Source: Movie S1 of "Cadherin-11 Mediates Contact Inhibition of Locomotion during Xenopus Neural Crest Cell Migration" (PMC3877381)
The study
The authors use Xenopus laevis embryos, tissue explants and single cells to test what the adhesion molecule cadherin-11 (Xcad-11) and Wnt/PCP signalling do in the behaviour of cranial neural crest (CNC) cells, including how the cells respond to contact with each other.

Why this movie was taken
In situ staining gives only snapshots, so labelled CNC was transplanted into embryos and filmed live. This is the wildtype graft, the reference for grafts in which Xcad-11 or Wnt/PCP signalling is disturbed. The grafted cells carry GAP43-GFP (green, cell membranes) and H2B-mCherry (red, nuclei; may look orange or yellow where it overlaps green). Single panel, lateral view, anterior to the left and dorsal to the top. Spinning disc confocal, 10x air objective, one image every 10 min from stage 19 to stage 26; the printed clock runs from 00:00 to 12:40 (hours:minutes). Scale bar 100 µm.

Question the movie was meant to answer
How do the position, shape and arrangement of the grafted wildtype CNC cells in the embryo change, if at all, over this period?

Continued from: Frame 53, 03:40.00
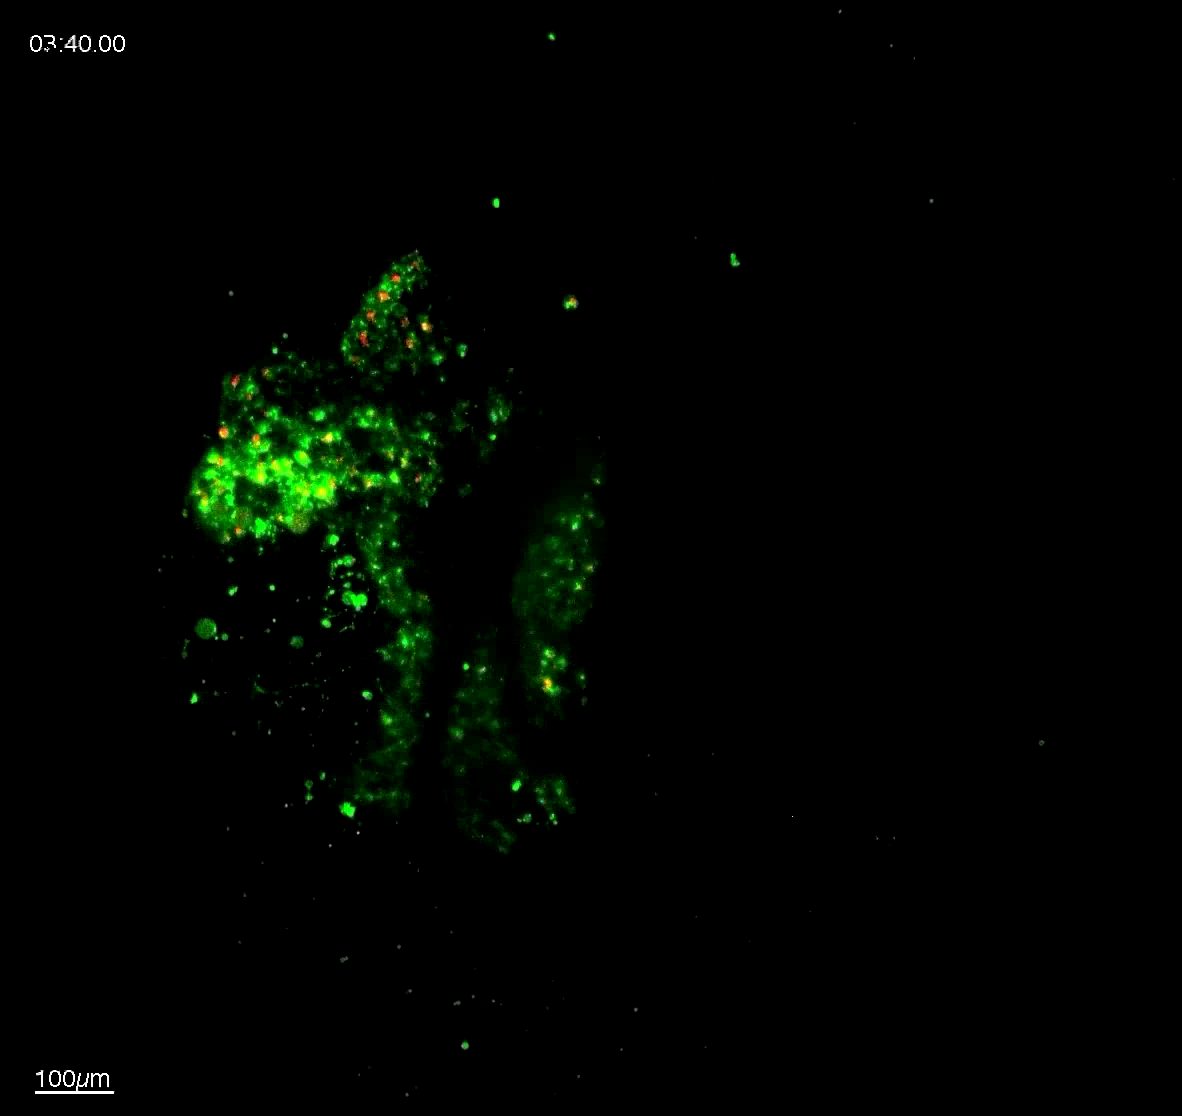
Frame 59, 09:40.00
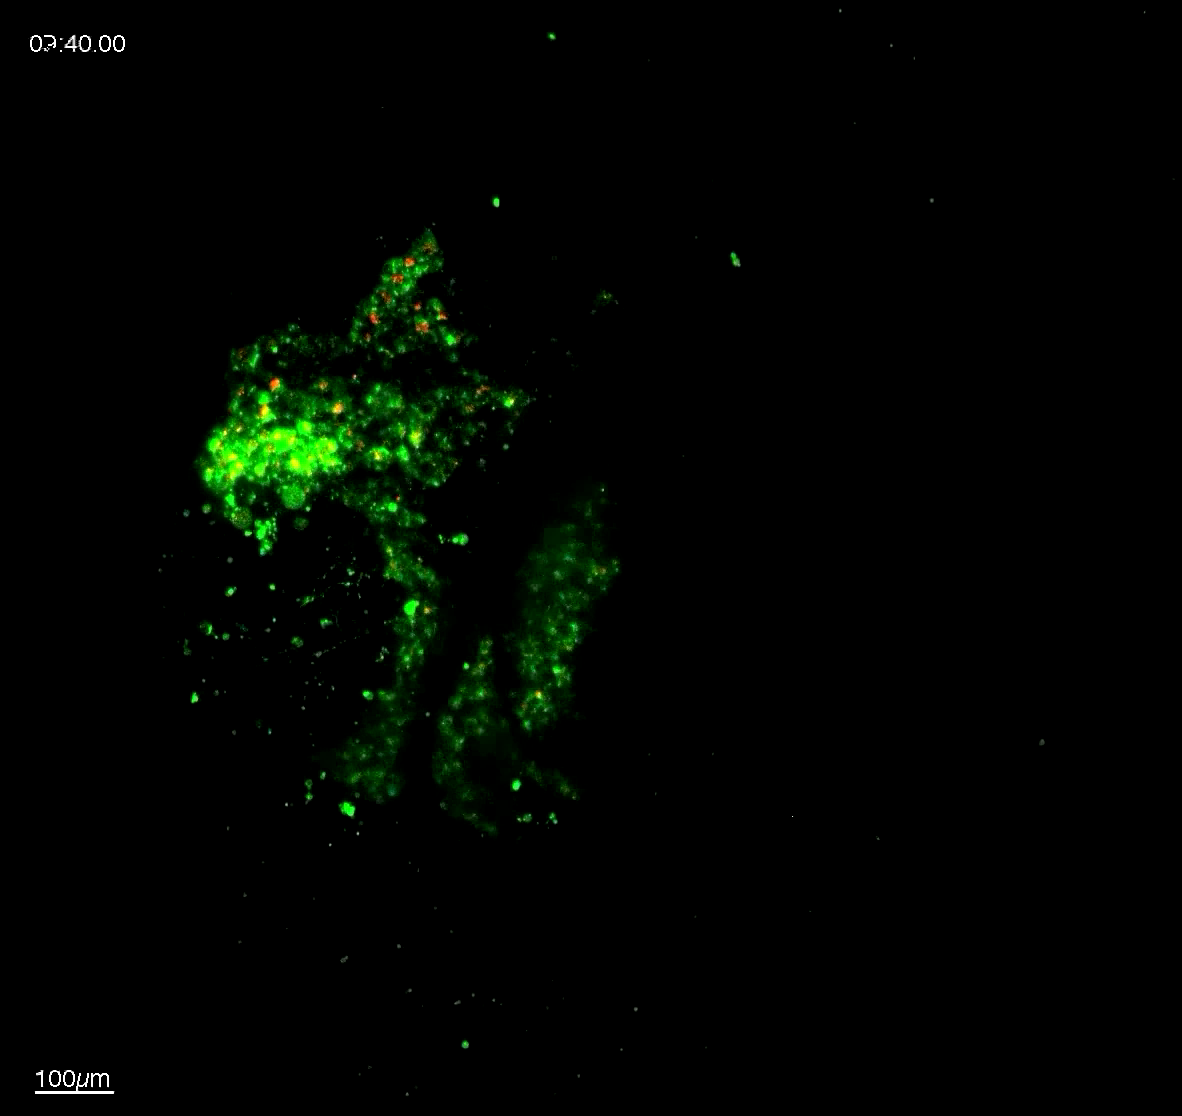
The third crest column is moving slowly ventrally relative to the rest of the graft. A small early slip, then slower drift, lifts the lobe, front stream and second column by about 35-40 µm and the dorsal nucleated cells by about 20-25 µm. Cells within the third column rise only about 15 µm, so they gain roughly 20 µm ventrally, and the column's lower end drops by about 15 µm. Its upper end recedes by some 50 µm, far more than the cells there move, so that loss is probably mostly fading rather than trailing cells catching up.

The front stream's tip broadens about 30 µm anteriorly into cell-poor space, while corridors on either side of the second column persist. This fits collective spreading toward free space, but cannot show what guides it. The second column's branches now bracket a dim, cell-poor pocket.

The lobe's hole closes within 10 minutes, during the slip, again favouring changed focus. Bright clumps at the posterior fork stay put as crest cells rise, so part of that branch's apparent tip was shed material. A large rounded cell beneath the lobe disappears between 09:00 and 09:10, possibly by disintegrating.

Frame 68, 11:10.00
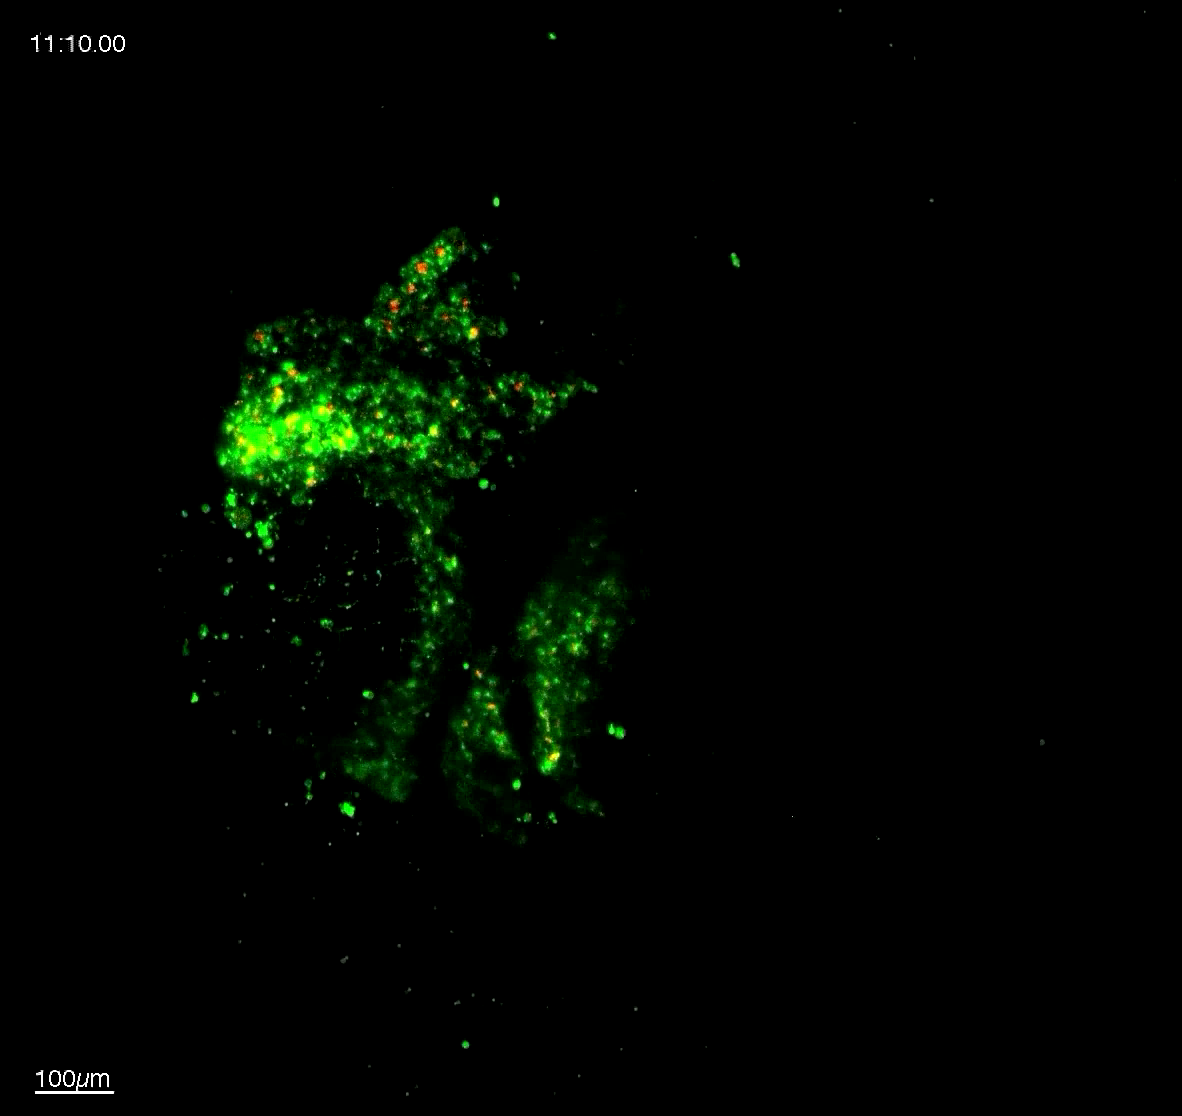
The third crest column keeps moving down as a group, while the lobe and front stream largely hold their ground. Its lower cells descend at about 1 µm/min before the final 10 minutes; its lower end gains about 55 µm and tapers to a bright tip. Its upper end falls by some 45 µm or fades, so the column moves ventrally more than it lengthens. The lobe instead shifts about 20 µm posteriorly and dorsally, mostly in a late slip, so drift cannot explain the descent.

The descending tip comes to lie just above the posterior branch of the second column's fork. That branch's link to the second column thins and is no longer visible by 11:10, so its cells may be changing streams, unless the bridge has only left focus.

Cells behind the lobe draw out into a posterior point, gaining roughly 45 µm beyond that slip; they may be spreading or coming into focus. The lobe and front stream now border a smooth, rounded cell-poor space, probably the unlabelled eye, as expected of mandibular crest.

The corridors otherwise persist. A loose clump beside the front stream drifts ventrally and posteriorly, independently of the crest, so it is probably shed cells carried over the surface, possibly by epidermal cilia.

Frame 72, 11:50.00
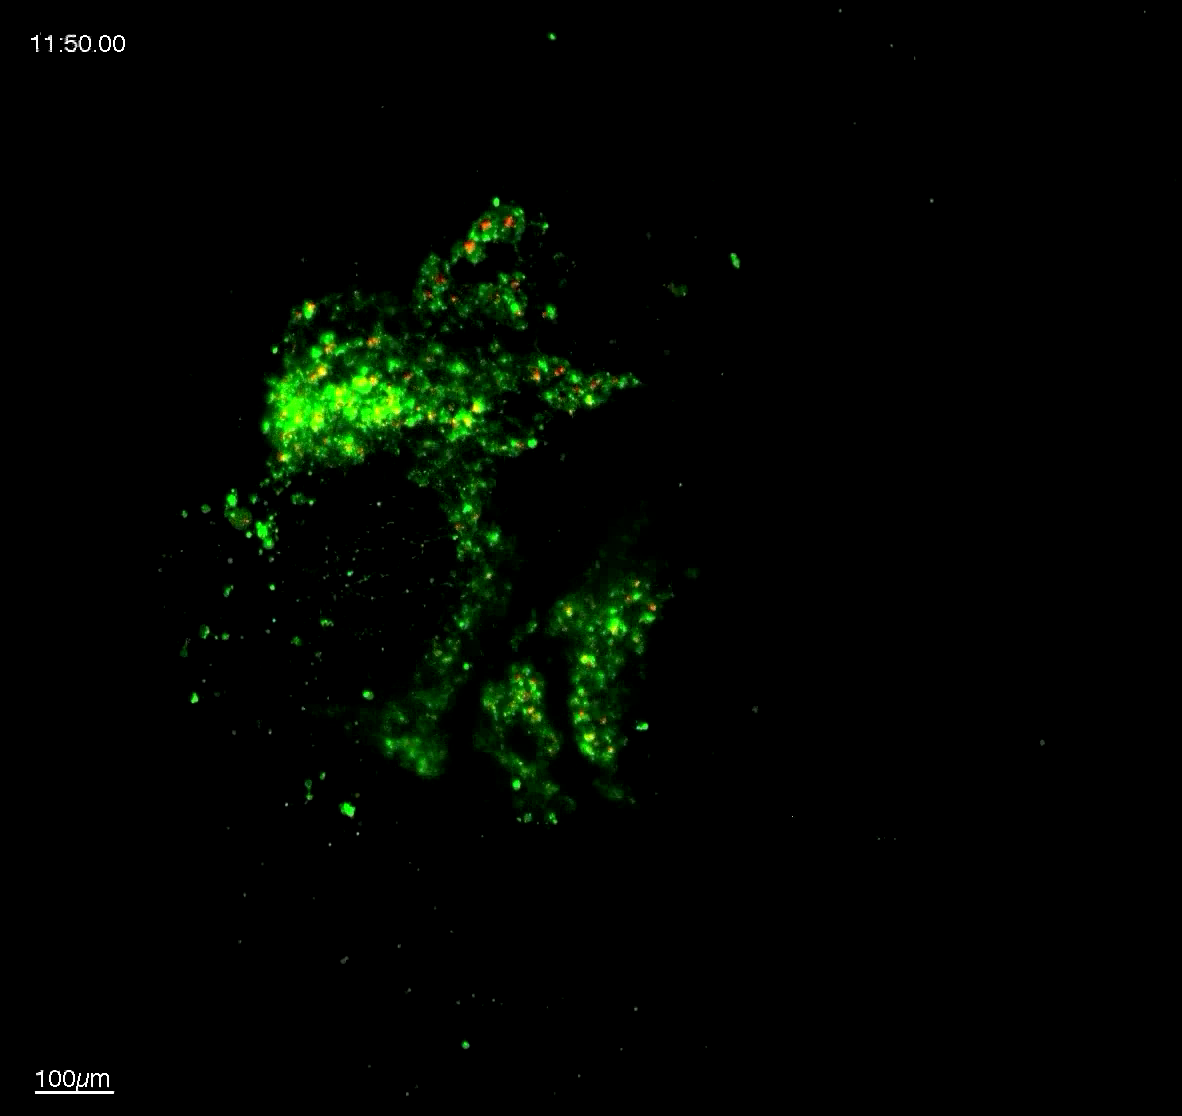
The embryo, not the crest, made most of this movement: it slipped and turned a few degrees, carrying the streams with it. In two steps, before 11:30 and after 11:40, with a partial slide back between them, the lobe moves about 50-55 µm posteriorly and 35 µm dorsally while several shed cells stay put. Dorsal cells move farther posteriorly than the front stream's tip, and the lobe rises more than the third column, as a small rotation predicts. At 11:40, H2B-mCherry nuclei smear along the slip direction but GAP43-GFP does not, so the embryo probably jerked during the nuclear exposure. Early muscle twitching could contribute at this age.

The third column's steady descent is no longer evident, and its tapered bright tip becomes blunt, perhaps through refocusing. The detached branch of the old fork now touches this tip and extends it ventrally, so its cells appear to be joining the third column. The second column's cells form a clearer ring around its cell-poor centre. They may be surrounding an unlabelled mesodermal arch core, but the refocusing could also explain it. The streams and their corridors persist.

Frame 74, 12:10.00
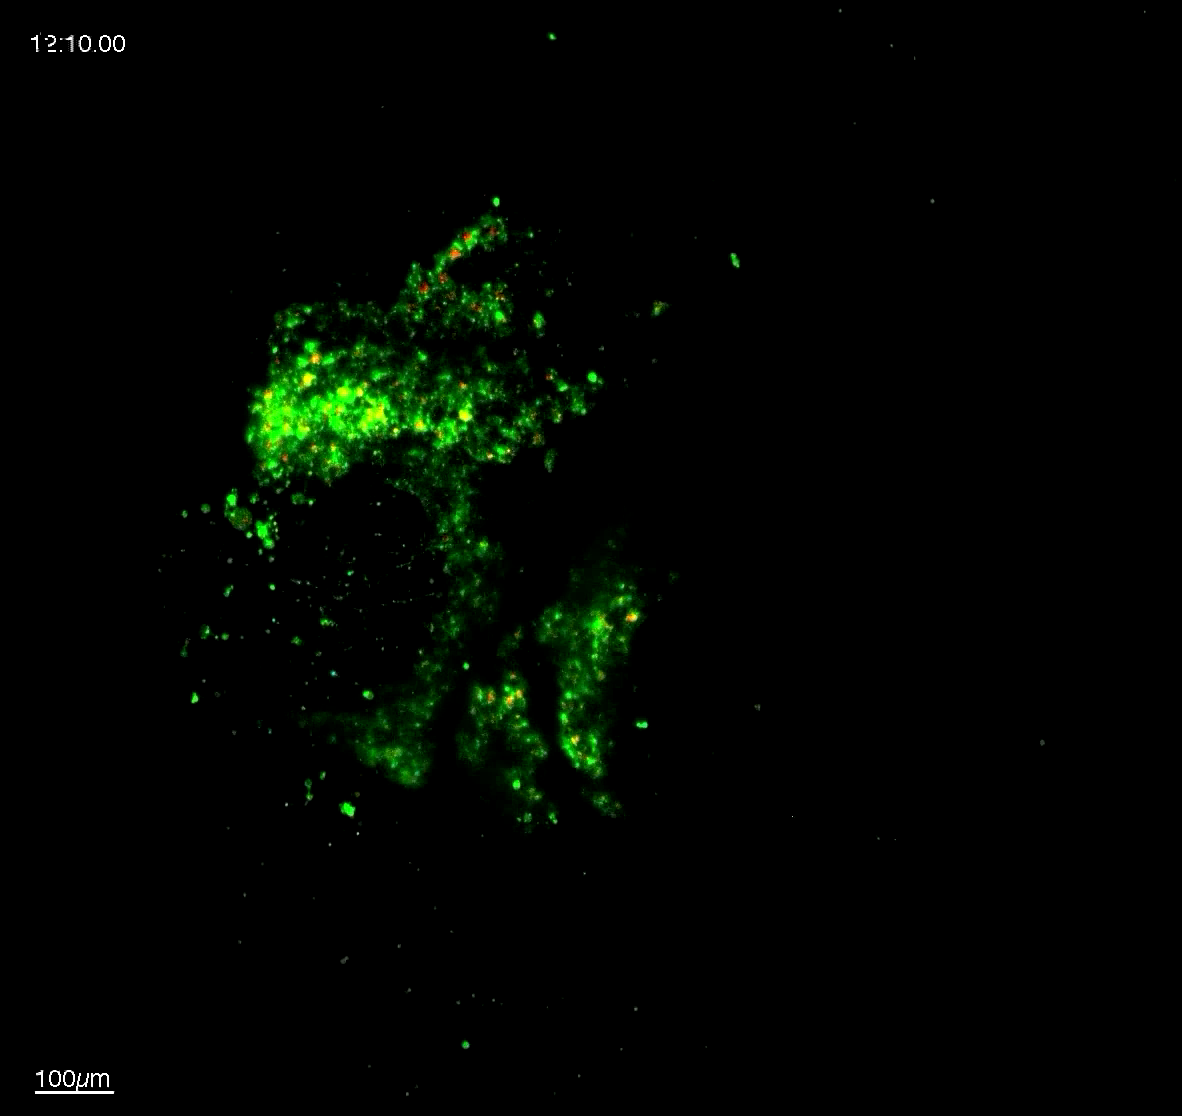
The embryo has drifted back anteriorly and slightly ventrally, partly reversing the last slip, so the crest shows little clear migration of its own. The lobe, dorsal nucleated cells, front stream and both posterior columns all move about 15-20 µm anteriorly and 5-12 µm ventrally, mostly in the first 10 minutes, while the shed cells beneath the lobe stay put. The corridors between streams keep their width.

The posterior point behind the lobe thins and breaks up, its end receding about 45 µm, well beyond the drift. Its cells may be scattering, as a few now stand apart, but many fade in place, so a change in depth is at least as likely. This weakens the earlier suggestion that the point formed by active spreading.

The ring in the second column is also less complete, its anterior side dimming, so it is not yet good evidence that crest surrounds a mesodermal arch core.

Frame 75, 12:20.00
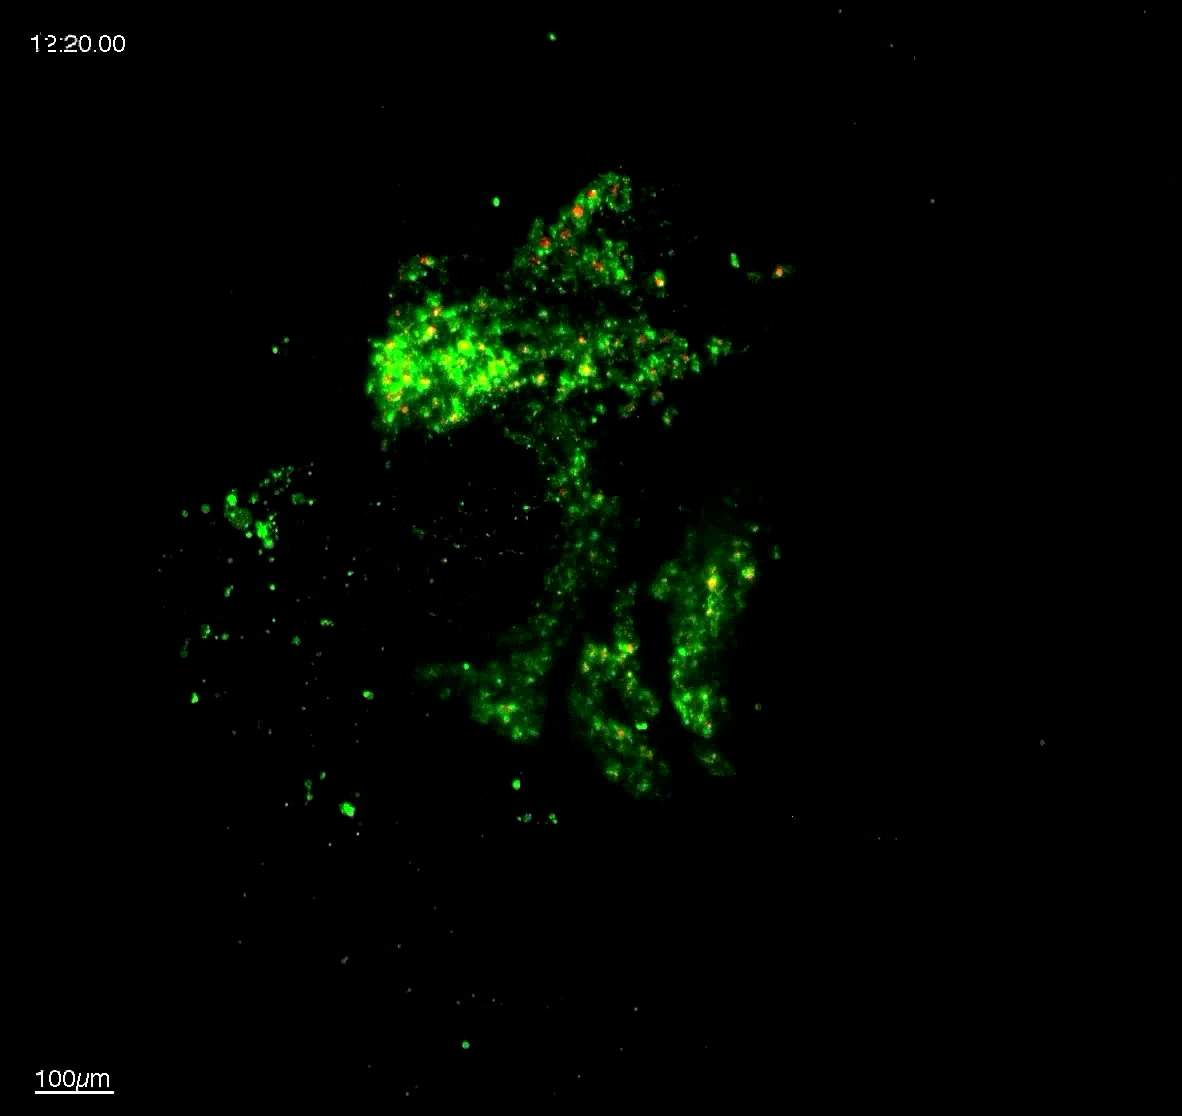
The embryo has lurched posteriorly and dorsally again, carrying the crest with it in a jump as large as the biggest earlier slip. The lobe, dorsal nucleated cells, front stream and both posterior columns all move about 140-155 µm posteriorly and 55-60 µm dorsally in 10 minutes, roughly ten times the front stream's earlier migration rate. The shifts are nearly equal everywhere, so this is mostly sliding with about 1° of rotation; early muscle twitches could have caused it, but gravity or loose mounting would do the same.

The streams, their corridors and the rounded, presumptive eye space survive intact. The fine processes in that space also appear to travel with the embryo. Shed clumps stay put, including spots that had seemed part of the second column's tip and the lobe's ventral edge, so those edges were partly debris.

The second column again forms a nearly complete ring around a cell-poor centre. Its return after dimming makes real structure likelier, perhaps crest around an unlabelled mesodermal core, with focus governing its visibility.

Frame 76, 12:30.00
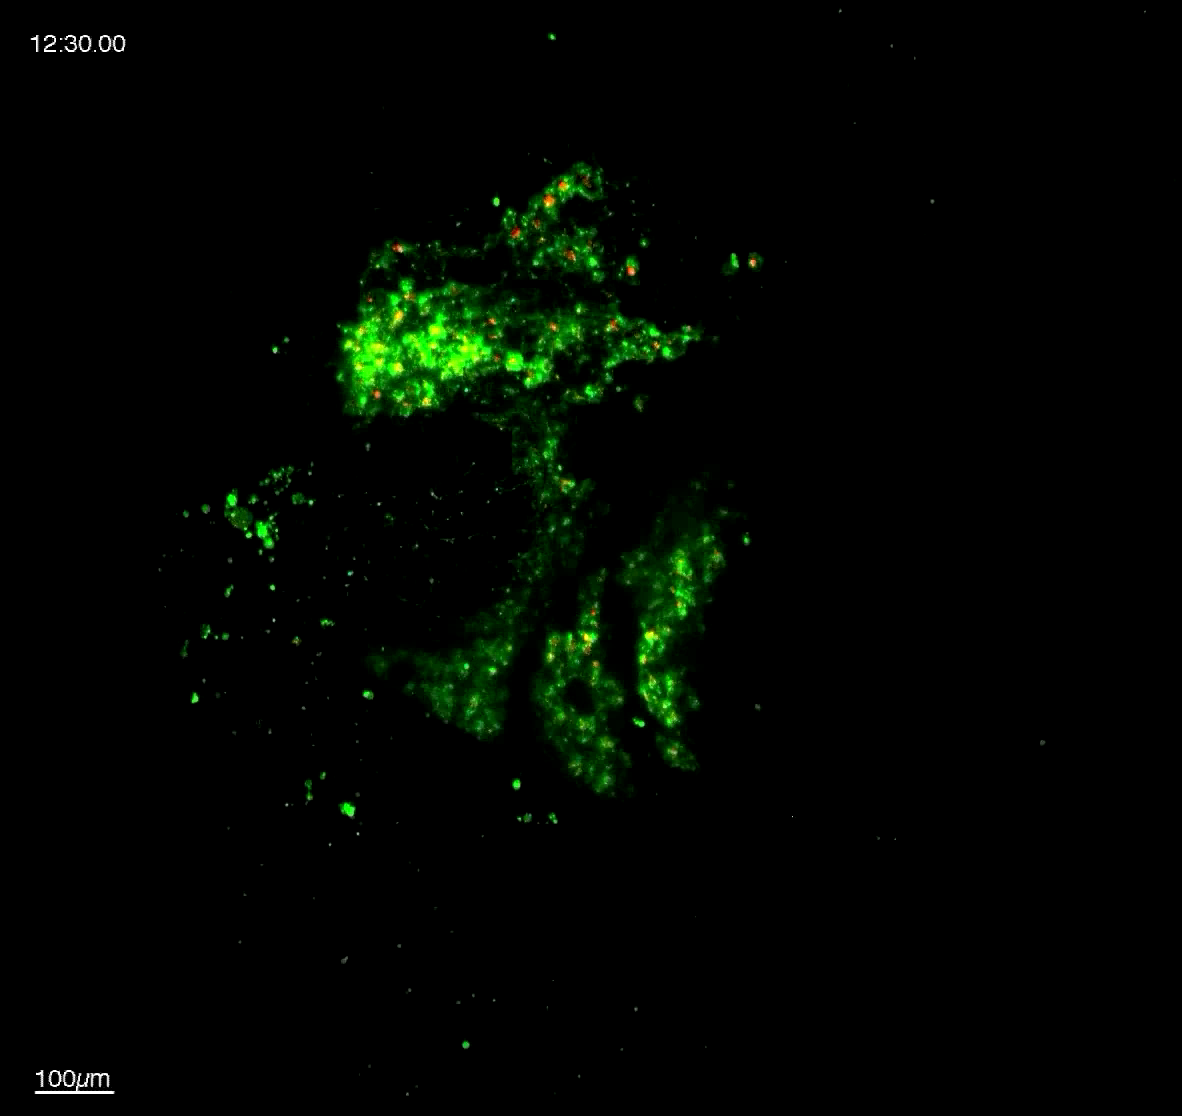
The embryo has slid partly back anteriorly with a slight turn, so the crest streams are again being carried more than migrating. The lobe and dorsal nucleated cells move about 35 µm anteriorly and 16-20 µm dorsally. The front stream's tip and second column move about 45 µm anteriorly but rise only about 10 µm, as a rotation of about 1° predicts, while shed clumps stay put.

The second column now encloses a compact, round cell-poor centre about 35 µm wide. The centre has travelled with the column, so it is a real feature of the tissue. Pharyngeal arch crest is known from other work to surround a mesodermal core, though in chick some crest also enters it (PMC2634972); this is the likeliest reading here, although the core is unlabelled.

Behind the lobe, the cells again form a continuous tapering point, so its breakup at 12:10 was probably mostly a change in depth, not scattering. The front stream's faint anterior edge extends about 15 µm beyond the drift, perhaps only refocusing. The streams and their corridors persist.

